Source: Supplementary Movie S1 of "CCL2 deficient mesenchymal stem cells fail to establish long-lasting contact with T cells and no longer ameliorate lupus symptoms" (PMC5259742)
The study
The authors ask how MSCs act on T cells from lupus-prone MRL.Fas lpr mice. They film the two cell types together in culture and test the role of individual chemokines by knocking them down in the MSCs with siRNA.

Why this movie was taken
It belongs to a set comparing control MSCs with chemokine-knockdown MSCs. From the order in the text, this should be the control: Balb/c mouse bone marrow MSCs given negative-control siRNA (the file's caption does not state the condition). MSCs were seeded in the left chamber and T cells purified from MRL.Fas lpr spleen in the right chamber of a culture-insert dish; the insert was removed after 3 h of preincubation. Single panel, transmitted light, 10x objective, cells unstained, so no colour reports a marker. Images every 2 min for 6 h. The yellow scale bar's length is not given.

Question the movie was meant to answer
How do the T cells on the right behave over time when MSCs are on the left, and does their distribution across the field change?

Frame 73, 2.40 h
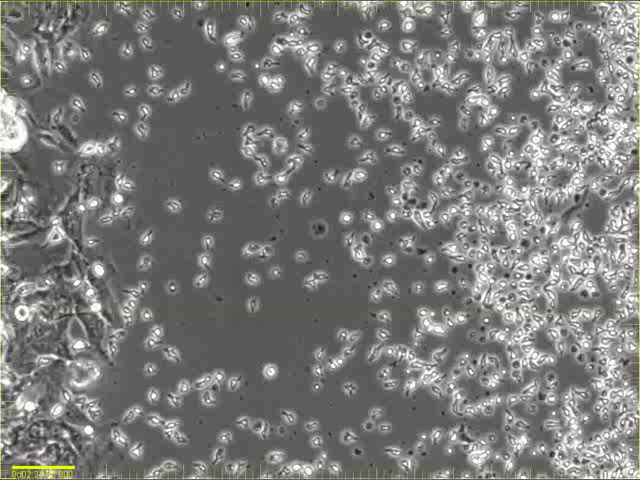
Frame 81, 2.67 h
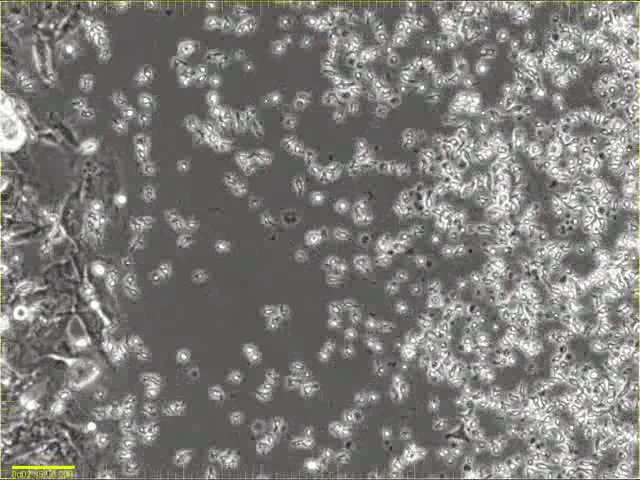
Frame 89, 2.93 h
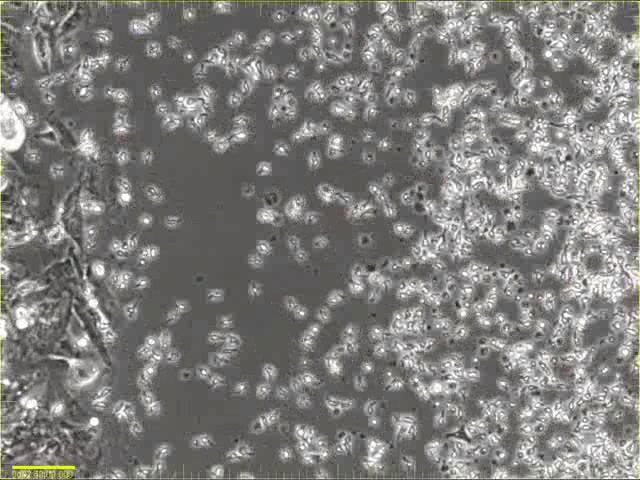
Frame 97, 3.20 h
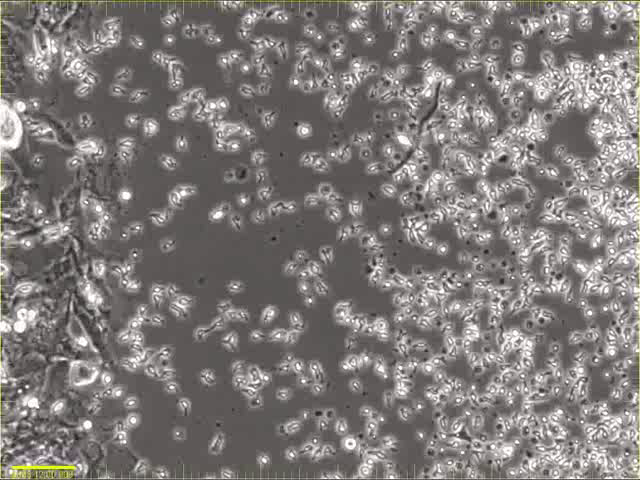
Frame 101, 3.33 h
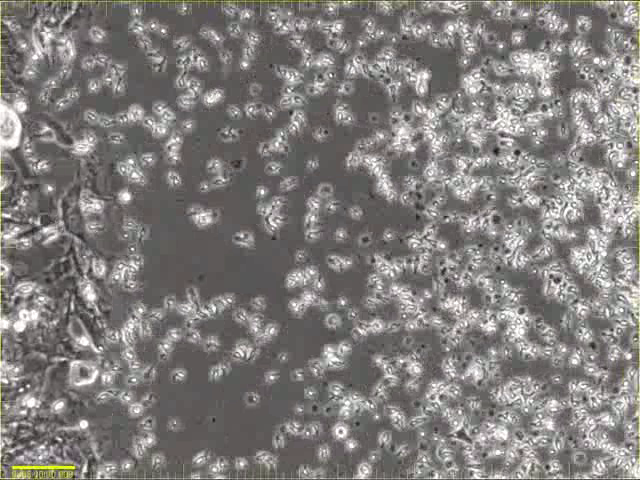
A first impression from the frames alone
Widely separated loose bodies travel on a similar oblique course, and that course differs from the early one. Seen: after about 2.4 h the granular cell moves toward the MSCs and toward the upper border. A distinctive bright round cell far below it takes a similar oblique path from about 3.07 to 3.60 h, and the strand shifts in the same general sense from about 3.07 to 5.63 h despite its swings. In the first 1.2 h the granular cell instead moved toward the MSCs and slightly toward the lower border. Inference: similar headings in unlike bodies far apart fit a slow current whose direction changed better than independent crawling. A rotating flow could also explain why T cells crowd one part of the MSC border more than another. Against it, attached bodies and a patch of dark cells at the reservoir edge hold their places, so only loosely attached objects would be carried.

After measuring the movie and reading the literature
Loose bodies drift together, perhaps in slow current
In a dish testing whether stem cells attract immune cells, a dead-looking cell, a bright round cell and a fibre slid the same way for over half an hour, which may mean that the culture medium was slowly moving or that moving T cells pushed them.

What did not work comes first. Distant loose bodies share a mean course, but their step-by-step fluctuations do not correlate, which is what a simple common current should have given. Late in the movie the crowd defeats automatic tracking, so late agreement rests on 6 bodies chosen by hand.

The observation itself is there. The granular cell goes MSC-ward and down until about 1.2 h, then MSC-ward and up from about 2.1 to 4.8 h, and stops. During frames 91-109 it, a bright round cell far below and a fibre above head at 130, 135 and 128 degrees. A blob, a dark body and a speck take similar courses, 129-153 degrees, in overlapping windows. After about 4 h the fibre departs from it. Early on, 15 of 25 moving debris tracks go MSC-ward and down (35 tracks in all). Adhered specks and MSCs stay put, so this is not stage drift.

Is it a current? Debris also drifts in dishes with few migrating T cells: net upward in 3 of 5 other movies (S2, 13 of 14 movers; S3, 42 of 62; S4, 26 of 40), but S5 drifts slightly down and S6 has no net drift. With no detected cell within 25 px, upward drift remains clear in S3 and S4. One fibre in S3 glides about 180 px through mostly open field. Something other than T-cell contact therefore moves loose bodies in at least S3 and S4. In S1, pushing by the T-cell stream remains a serious rival: the clear MSC-ward drift is seen only there, is faster near T cells, and the vertical component without near neighbours is not significant. None of the 5 other movies shows S1's change of course. I put medium flow at about 55%. Rotation, its cause and an effect on crowding at the MSC border are untested; beads or a sealed chamber would be needed.

Does it matter for the paper? Early T-cell displacement toward MSCs, 12-19 px per 4 min, far exceeds average debris drift of about 1 px, so simple transport does not explain the migration. Whether flow distorted the chemokine gradient is unknown. Fig. 4, Fig. 5 and Supplementary Fig. S3 plot no passive bodies, and no passage read mentions flow correction. That flow disturbs chemotaxis assays is known: PMC3118187 seals its chamber for this reason. What is left is a quality-control note on these movies, not new biology.

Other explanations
1) Pushing or dragging by the T-cell stream as the main cause in S1 (about 30%). For: clear MSC-ward drift only in S1, where T cells stream that way; steps near T cells are faster MSC-ward (-1.54±0.22 vs -0.94±0.32 px/4 min); uncorrelated step fluctuations; late S1 bodies are in the crowd. Against: some motion without a detected neighbouring cell; smooth gliding of the granular cell in open gap near f73-83; drift in S2-S4 with few migrating T cells.
2) Dish tilt with sliding (about 10%). For: steady upward drift in three dishes. Against: the S1 granular cell and debris first went down.
3) Independent crawling or coincidence among hand-picked bodies (about 5%). For: stop-start course of the granular cell, selection. Against: a fibre shares the heading at f91-109; the automatic early sample is directional.
4) Stage drift: excluded by fixed specks and MSCs.

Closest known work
PMC3118187 (opened in passages), nearest: ibidi mu-Slide Chemotaxis. Same: warns that evaporation, temperature-driven bubble changes and pressure differences cause flow that disturbs chemotaxis gradients, so the chamber is sealed. Differs: no debris tracking, no open insert dish, no MSC or T cells. Left as new: only that loose bodies drift in these particular movies.
PMC7231302 (opened in passages): a flow-free gradient chamber for Jurkat cells; same concern, different device.
PMC5259742 (source, opened): same movies, drift not reported in passages read.
PMC10562802 (not opened; search hit): naive T-cell chemotaxis.

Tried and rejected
Against my reading: step correlations between bodies negative; late automatic tracks unordered; S1 early vertical drift without nearby cells not different from zero; S5 drifts down (y CI [+0.13,+1.41]) and S6 has no net drift (y CI [-0.64,+0.33]); strand disagrees at f121-135. My earlier per-step errors treated steps of one track as independent and let the S3 strand count many times; I replaced them with track-level intervals with the strand excluded, which weakened the S3 drift from -1.03 to -0.78 px/4 min (no nearby cell) and removed S2 from the no-neighbour evidence.

Displacement histograms show early-down, late-up without selection, but late values mix in T-cell motion. A first version crashed.

T-cell mean displacement, the first reader's refuter: S1 y = +4.4±1.8, -4.4±1.9, -4.9±2.8 px/4 min in 0-1.2, 1.2-2.4, 2.4-3.6 h. Same sign change as loose bodies but about 2 SE each, useless after 3.6 h, and other movies are as noisy. T-cell x was -12.3±4.0, -19.0±3.6, -4.3±2.4, so average debris drift of about 1 px is too small to account for the early migration; individual bodies reach 6 px, and in 2.4-3.6 h the comparison is not decisive.

Conditions of S2-S6 are taken from the text order.

